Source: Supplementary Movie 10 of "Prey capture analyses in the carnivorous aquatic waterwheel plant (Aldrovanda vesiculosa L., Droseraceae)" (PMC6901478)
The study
The authors film encounters between underwater snap-traps of an Australian ecotype of the waterwheel plant and a potential natural prey, the water flea Daphnia longicephala, with high-speed cameras in the laboratory.

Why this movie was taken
It is one of 14 recorded prey capture attempts (number 10). A single trap, cut from the seventh leaf whorl, is held by its petiole in modelling clay in a small water-filled cuvette (3 ml, about 5 animals per ml, 24 °C). The prey is 6 days old. The trap has two lobes joined by a midrib, with infolded toothed rims; an enclosure boundary divides the thinner outer region of each lobe from the thicker central region. Foliar bristles stand beside the trap. The animal has a compound eye, second antennae used for swimming, and a tail spine. Single greyscale view through a horizontal stereomicroscope, no staining. Recorded at 1,000 fps, playback 20 fps; no clock is printed and it is unsure whether every recorded frame is included. Scale bar 1 mm.

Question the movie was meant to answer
How do the water flea and the trap move and affect each other during the encounter, and what is the outcome for the animal?

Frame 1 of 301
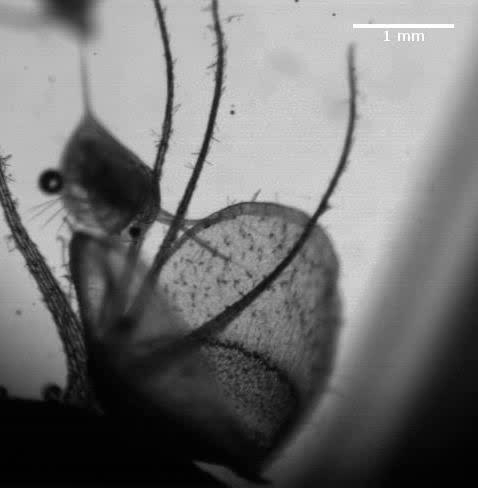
The waterwheel plant's snap-trap is set and open, and a water flea has its head at the entrance. In this species, touch-sensitive hairs inside the lobes respond to deflection with an action potential. Motor cells beside the midrib then change turgor, releasing stored stress, so the midrib bends and swings the lobes together, typically within tens to about a hundred milliseconds. Slower narrowing later turns the trap into a sealed stomach.

Here one lobe shows its broad, translucent outer region, sprinkled with small dark structures that are probably glandular trichomes. The dark arc of the enclosure boundary separates it from the thicker, densely stippled central region, where digestive glands and trigger hairs are known to lie. The opposite lobe stands nearly edge-on, leaving a wide gape. Foliar bristles rise around the entrance and may steer or confine visitors.

The Daphnia hangs head-down, its compound eye level with the rims and its tail spine pointing away from the trap. A second antenna reaches across the near rim of the broad lobe, while most of the carapace remains outside. A swimming stroke could therefore carry an appendage onto a trigger hair, but no contact with one can be identified yet. The test is whether the trap fires, and whether it encloses, grips or misses an animal only partly inside.

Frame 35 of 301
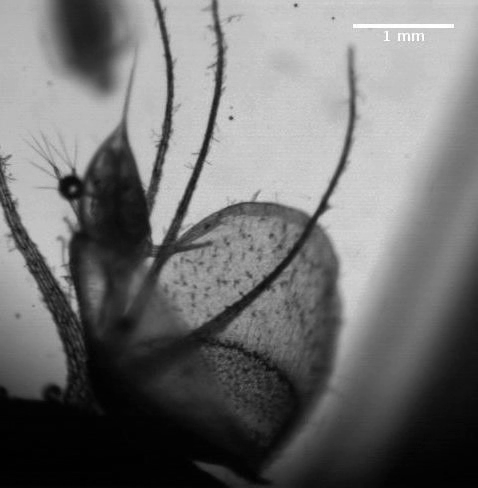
The water flea drives itself into the open trap with a swimming stroke. Its second antennae sweep back toward the tail: the one over the broad lobe swings from slanting inward to nearly level, while the other rises beside the carapace with its swimming setae fanned out. In Daphnia, muscles in the head power this stroke, and spread setae push against the water. The head descends about 0.4 mm, carrying the compound eye out of sight behind the rim of the edge-on lobe. The carapace also turns and now looks narrower, probably because the animal is rolling as it enters.

The trap has not fired. Its lobe rims, enclosure boundary and gape hold their positions, so either no trigger hair has been bent enough or closure has not yet begun. About 34 ms would have passed if every recorded frame is included. The bristles also stay still, giving no sign that they deflect the animal. The head's entry brings it nearer the sensory region, but contact remains unseen.

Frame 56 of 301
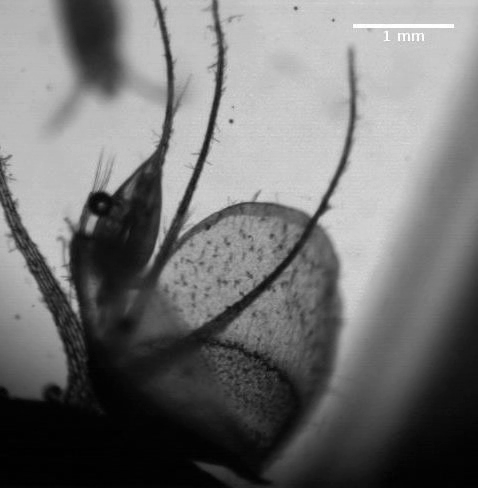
The water flea finishes its power stroke and glides deeper, carrying its head and the front of its carapace behind the edge-on lobe, probably into the gape; a single view cannot fix the depth. The antenna by that lobe swings up toward the tail as its fan of swimming setae closes into a narrow bundle. The other antenna leaves the face of the broad lobe and sweeps tailward along its rim. The body drops about 0.25 mm, fastest at first. As the descent slows, the body tilts, bringing the tail spine in line with a foliar bristle. Unequal thrust from the antennae or the hidden head meeting the lobe wall could cause this pivot. The bristle does not bend, so contact with the spine is unproven.

The trap stays open and its rims do not move, so no mechanical response is visible; an electrical signal in the lobe would not be seen. The dark, round, bright-centred body on the carapace edge is probably an attached air bubble. A second, out-of-focus flea spreads its antennae, probably in a recovery stroke.

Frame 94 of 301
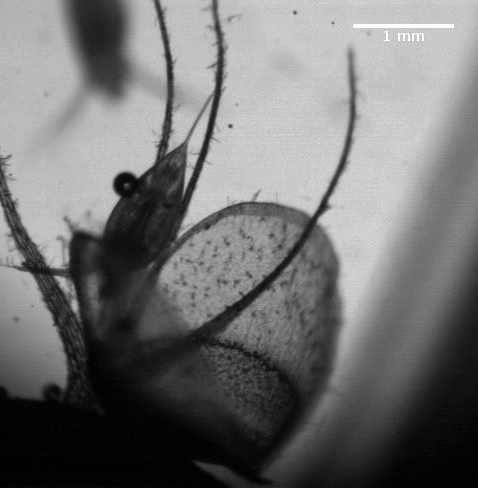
The water flea recovers for another stroke, and in doing so it puts one antenna outside the trap and swings the other into it. The antenna by the edge-on lobe moves headward over the rim, its branches curling as their setae trail, then straightens almost perpendicular to the lobe's outer face. The other antenna, which ended its stroke along the broad lobe's rim, folds back past the head and down among the lobes. Within about 20 ms (if every frame is included) its branches lie, blurred, at the enclosure boundary, where they stay. This is the first appendage to reach so deep, probably inside the gape, although one view cannot exclude that it lies behind a lobe.

Trailing, folded setae reduce drag in a Daphnia recovery stroke, but the forward sweep still tends to push the body backward. Here the carapace leans toward the broad lobe and its tail end withdraws by about 0.1 mm. The tail spine swings across to the next foliar bristle, which does not deflect, and the probable bubble stays on the carapace.

The trap stays open, so the antenna has either missed the trigger hairs or bent them too little.

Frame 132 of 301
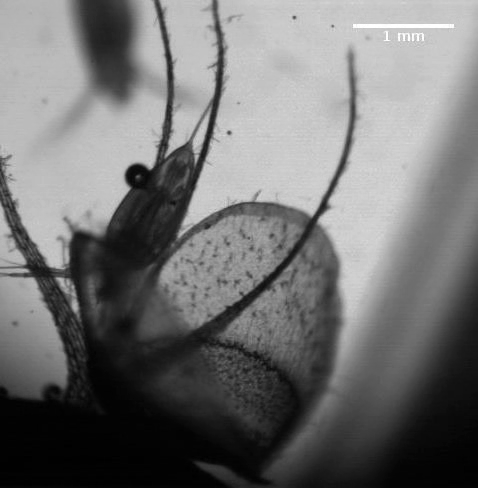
The water flea pauses between strokes with both antennae spread: one outside the edge-on lobe, the other resting among the lobes with its branches at the enclosure boundary. The outer antenna stays nearly perpendicular to the lobe's outer face, and its two branches part slightly, as they would when set for the next power stroke. The inner one keeps its place throughout, so it lies close to where trigger hairs are known to stand without driving the trap to fire.

Meanwhile the body turns slowly and smoothly. The carapace edge carrying the probable bubble shifts about 0.15 mm toward the broad lobe and slightly outward, but the spine base moves only about 0.05 mm, so the animal is probably rolling as well as tilting. Residual momentum, a push from a braced antenna or the bubble's buoyancy could drive this; no swimming stroke does.

The second flea sinks slightly with its antennae held out, as Daphnia do between strokes.

The lobes remain open and still. If every recorded frame is included, 131 ms have passed since the start. A motionless limb bends no hair further, so a pause like this should be a weak stimulus even if contact has been made.

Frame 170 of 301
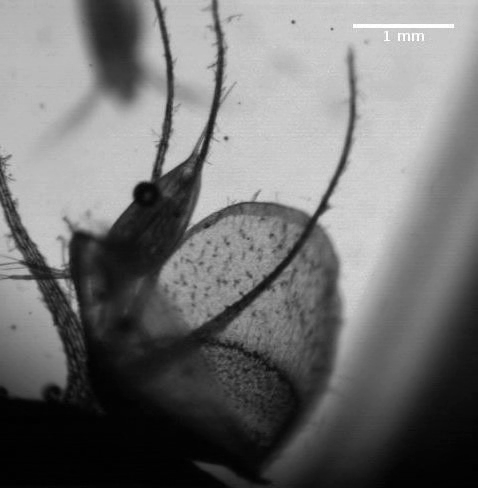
The water flea ends its pause and starts a second power stroke at the still-open trap. For roughly the first half of this interval its body barely moves. Then it speeds up, and most of the bubble's nearly 0.2 mm advance comes late; part of that advance is probably roll, since the carapace outline also changes. Drifting particles move much less, so water flow alone does not explain it. Meanwhile the antenna outside the edge-on lobe begins to open its setae, and one branch lifts slightly tailward, as expected when the swimming muscles start a stroke. The inner antenna still lies among the lobes, its branches at the enclosure boundary, and has hardly begun to move. The bubble is carried downward, which makes its buoyancy an unlikely driver.

The carapace also leans further toward the broad lobe. The tail spine now crosses the neighbouring bristle, which does not bend, so they may simply overlap at different depths.

The lobes have not moved. Renewed thrust could drag the inner antenna past trigger hairs, but no triggering is visible yet.

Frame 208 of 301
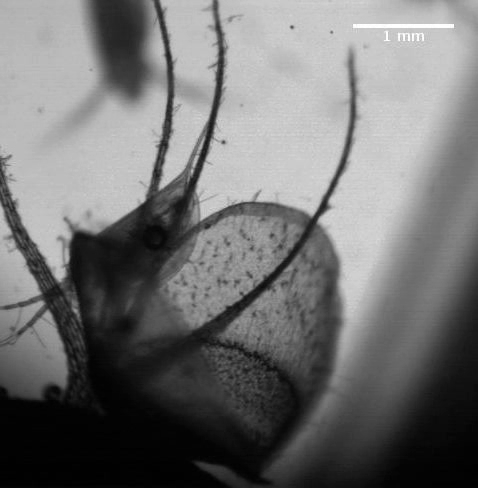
The water flea makes a second power stroke with one antenna inside the trap, and the stroke rolls it as much as it advances it. The antenna that had been resting at the enclosure boundary sweeps tailward through the gape, its setae spread, and leaves along the broad lobe's face within roughly 25 ms if every frame is included. The outer antenna only lifts slightly and parts its branches. Thrust from one side, with the other antenna hindered by the rim, would explain the roll. The bubble moves about 0.4 mm from the carapace edge onto its face, whereas the spine base advances only about 0.2 mm. A thin, convex carapace margin now overlaps the broad lobe, and the eye, a faint dark spot behind the edge-on lobe, shifts toward the trap's end.

Nearly all this body motion ends about halfway through. Then both antennae recover: the outer one swings headward, and in the last 5–10 frames the inner one folds back among the lobes, this time closer to the trap's end and again reaching about the enclosure boundary.

The lobes remain open and unmoved. A full sweep inside has produced no visible closure so far; either the hairs were missed or bent too little, or a response is still on its way.

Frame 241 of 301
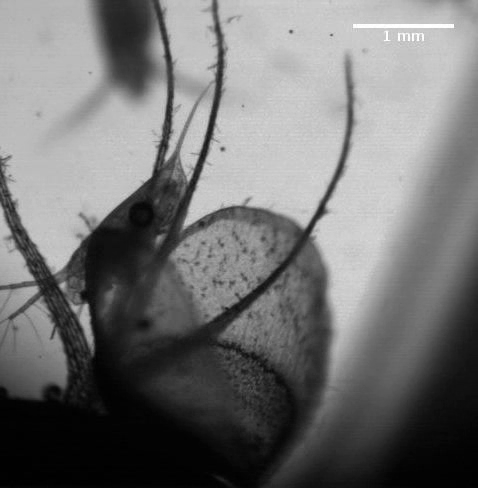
The trap has fired, with one of the flea's antennae probably inside it. For most of this interval the lobes hold still while the flea backs out and unrolls slowly by about 0.13 mm. Its inner antenna remains among the lobes with its setae spreading near the enclosure boundary. Then, within the last 5–6 frames (about 6 ms or less if every frame is included), both lobes swing inward. A dark spot on the edge-on lobe moves about 0.17 mm and the broad lobe's outer margin about 0.1 mm. The trap's base also shifts against its mount, consistent with the midrib bending as motor cells change turgor and stored stress is released.

The inner antenna is the likeliest trigger: it re-entered about 25–35 frames before the lobes moved, after its sweep through the gape. No hair contact is visible, so which movement counted is unknown.

The moving lobe slides off the flea's head, baring an antenna base and the compound eye beyond the end of the trap. One view cannot tell whether the head had been in that end of the gape or just outside it. The carapace also jumps outward by about 0.15 mm, probably pushed by a lobe or by expelled water, since the outer antenna lifts only slowly. Closure may therefore grip only an appendage, or miss the animal.

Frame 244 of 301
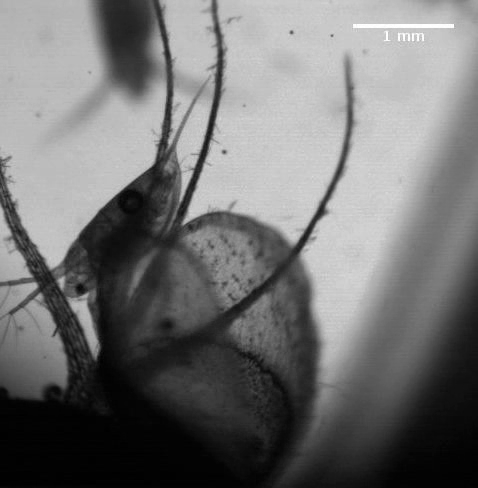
The trap keeps closing fast, and the water flea is carried outward as the lobes come in. The nearer lobe, previously edge-on, swings its translucent outer region about 0.23 mm across the broad lobe, while the broad lobe's margin comes in by 0.1–0.2 mm. The near lobe advances by roughly equal steps, about 80 mm/s if every recorded frame is included, its fastest in the snap. Such speed and the continued shift at the trap's base fit released midrib stress rather than slow growth, with the unequal lobe travel partly due to viewing angle or whole-trap twisting.

The compound eye and antenna base now stand clear beyond the trap's end. The carapace tilts and moves outward against the near lobe's direction, most at the bubble (about 0.16 mm), less at the eye (about 0.09 mm) and the spine. The outer antenna barely moves, so displaced water or contact with a rim probably pushes the animal. The gape remains open, and the inner antenna, last seen among the lobes, could still be caught.

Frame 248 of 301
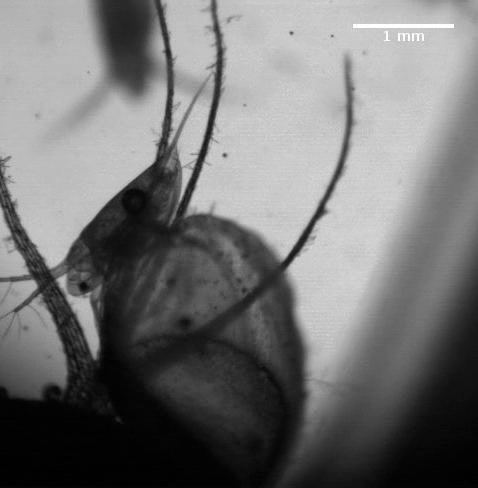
The trap nears the end of its rapid snap, with the near lobe slowing before the broad one. A dark spot on the near lobe advances about 0.18 mm, its steps shrinking from roughly 0.07 to 0.03 mm per frame, while the broad lobe's outer margin keeps coming in at a steadier rate (about 0.13–0.2 mm in all). The slowing probably reflects spent midrib stress, drag from water squeezed out, or something caught between the lobes. A narrow strip of the broad lobe's translucent face still shows between the rims, so the trap is not sealed.

The water flea is no longer moving away. Its eye and bubble pause, then shift about 0.04 mm toward the trap, while the outer antenna makes no fast power stroke. The outward push has therefore ended before the lobes have. Water following the lobe could carry the animal back, as a nearby particle also drifts slightly, or a gripped inner antenna could pull it. Its head remains outside.

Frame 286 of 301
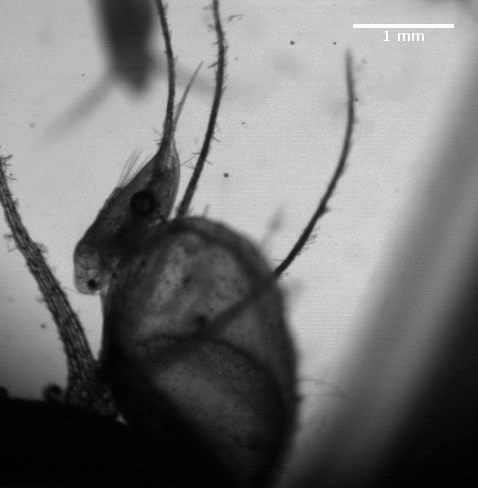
The trap finishes its rapid snap and has probably gripped the water flea by its inner antenna or a carapace edge. The broad lobe's margin all but stops by about frame 253. The near lobe creeps on with shrinking steps until about frame 267, its dark spot ending about 0.16 mm further in. If every frame is included, visible closure took roughly 30 ms, within the 20–50 ms reported for this species (PMC7671111). The strip of broad lobe between the rims is gone, so the rims now appear to meet or overlap, though sealing at the animal is unlikely.

The eye and bubble follow the lobe by nearly 0.1 mm, most of it in the first few frames. Before the near lobe has stopped, the flea strokes again: its outer antenna speeds up tailward from about frame 252, spreads its setae around frame 270 and folds against the carapace. The head moves only a few hundredths of a millimetre, toward the trap, whereas earlier strokes drove the animal forward by up to 0.4 mm. Clamping explains this best, although the lobe could simply block the body.

Two blurred appendage-like objects appear beyond the broad lobe; one drifts away, the other moves out and partly back. They lie too far from the flea's head to be its antenna, so another animal behind the trap is likely. The prey's head and most of its carapace remain outside.

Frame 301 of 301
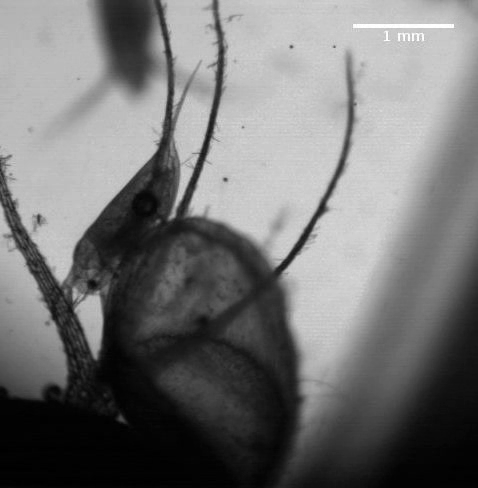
The water flea's outer antenna recovers from its stroke, yet the animal still does not move away from the closed trap. The setae fanned along the carapace fold and disappear as the antenna swings headward. Its branches pass beside the eye and then reach out ahead of the head toward the nearest bristle, all within about 15 ms if every frame is included. The swimming muscles therefore still work on this side. The eye holds its place and the bubble shifts by only about 0.03 mm, little more than the drift of nearby particles. An earlier recovery stroke pushed the carapace back by about 0.1 mm, so this immobility adds support for a hidden antenna or carapace edge being clamped, although the grip itself is never seen.

The lobes stay still, so the snap is over, and the slower narrowing is not visible in this short time. The recording ends with the flea probably held but not enclosed, its head and most of its carapace outside. Whether it later escapes remains unknown.

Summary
The waterwheel trap is a mechanically triggered snare. Known work shows that bending a sensory hair evokes an action potential (PMC4846995), and that motor-cell turgor change and released stress then bend the midrib and bring the lobes together (PMC9330566). Here the trap stayed open and still for about 235 frames (235 ms if every recorded frame is included) while a water flea worked at its entrance. A first power stroke drove the flea inward (frames 1–56). In the recovery that followed, one antenna ended outside the trap while the other swung in among the lobes, as far as the enclosure boundary (about 62–82), and rested there until about 170. A second stroke swept it out through the gape (about 172–198), and it folded back in at about 200–208. The lobes began to move at about 235–236, peaked near 80 mm/s around 241–244, slowed from about 246, and stopped by about 253 (broad lobe) and 267 (near lobe), giving roughly 30 ms of visible closure. The flea was pushed outward, then drawn slightly back, its head bared beyond the trap's end. Its free antenna beat and recovered, but the flea stayed beside the shut trap. Sealing and digestion were not recorded.

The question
The movie answers this partly. It shows the movements well: the flea's strokes (frames 1–56, 170–198), the antenna entering the trap twice (about 62–82 and 200–208), the snap (about 235–267), and the flea's outward jump and partial return (235–286). The prey's effect on the trap is inferred: an antenna was probably inside when the trap fired, but no trigger-hair contact is visible, and one view cannot prove its depth. The trap's effect on the prey is clearer, since its displacement coincides with closure. Frames 286–301 show the flea alive and not enclosed, its head and most of its carapace outside. It is probably clamped by the inner antenna or a carapace edge, as a full stroke hardly moved it. The grip itself is unseen. The authors list this encounter as a successful capture, but the recording ends too early to show whether the flea stays held.

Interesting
1. The antenna rested among the lobes for about 90 frames without firing the trap, yet the trap fired about 25–35 frames after the antenna swept through the gape and came back in. Moving contact, a second stimulus, or a delayed response to the sweep could explain this. Venus flytraps usually need two touches (PMC7351144), but this has not been analysed in detail in the waterwheel plant (PMC7671111). I am confident of the order, not of the cause. Deflecting single hairs while recording action potentials and filming closure would separate these.

2. The flea was displaced outward by about 0.3 mm as the lobes began moving (235–244), without a fast power stroke. Closure may push away prey straddling a rim, through water or lobe contact. The jump is clear; its mechanism is uncertain. Particle-tracking velocimetry with neutrally buoyant dummies at different positions could test this.

3. After closure, the free antenna completed a stroke and recovery with almost no body movement. In Supplementary Movie 11, listed as unsuccessful, the flea instead moves away until it has almost left the view within about 60 frames of the snap. Holding one appendage may be enough to restrain prey without enclosing it. I am moderately confident, because the lobe could simply block the body. A second camera could reveal the grip, and longer filming with force measurements could show whether such prey escape.

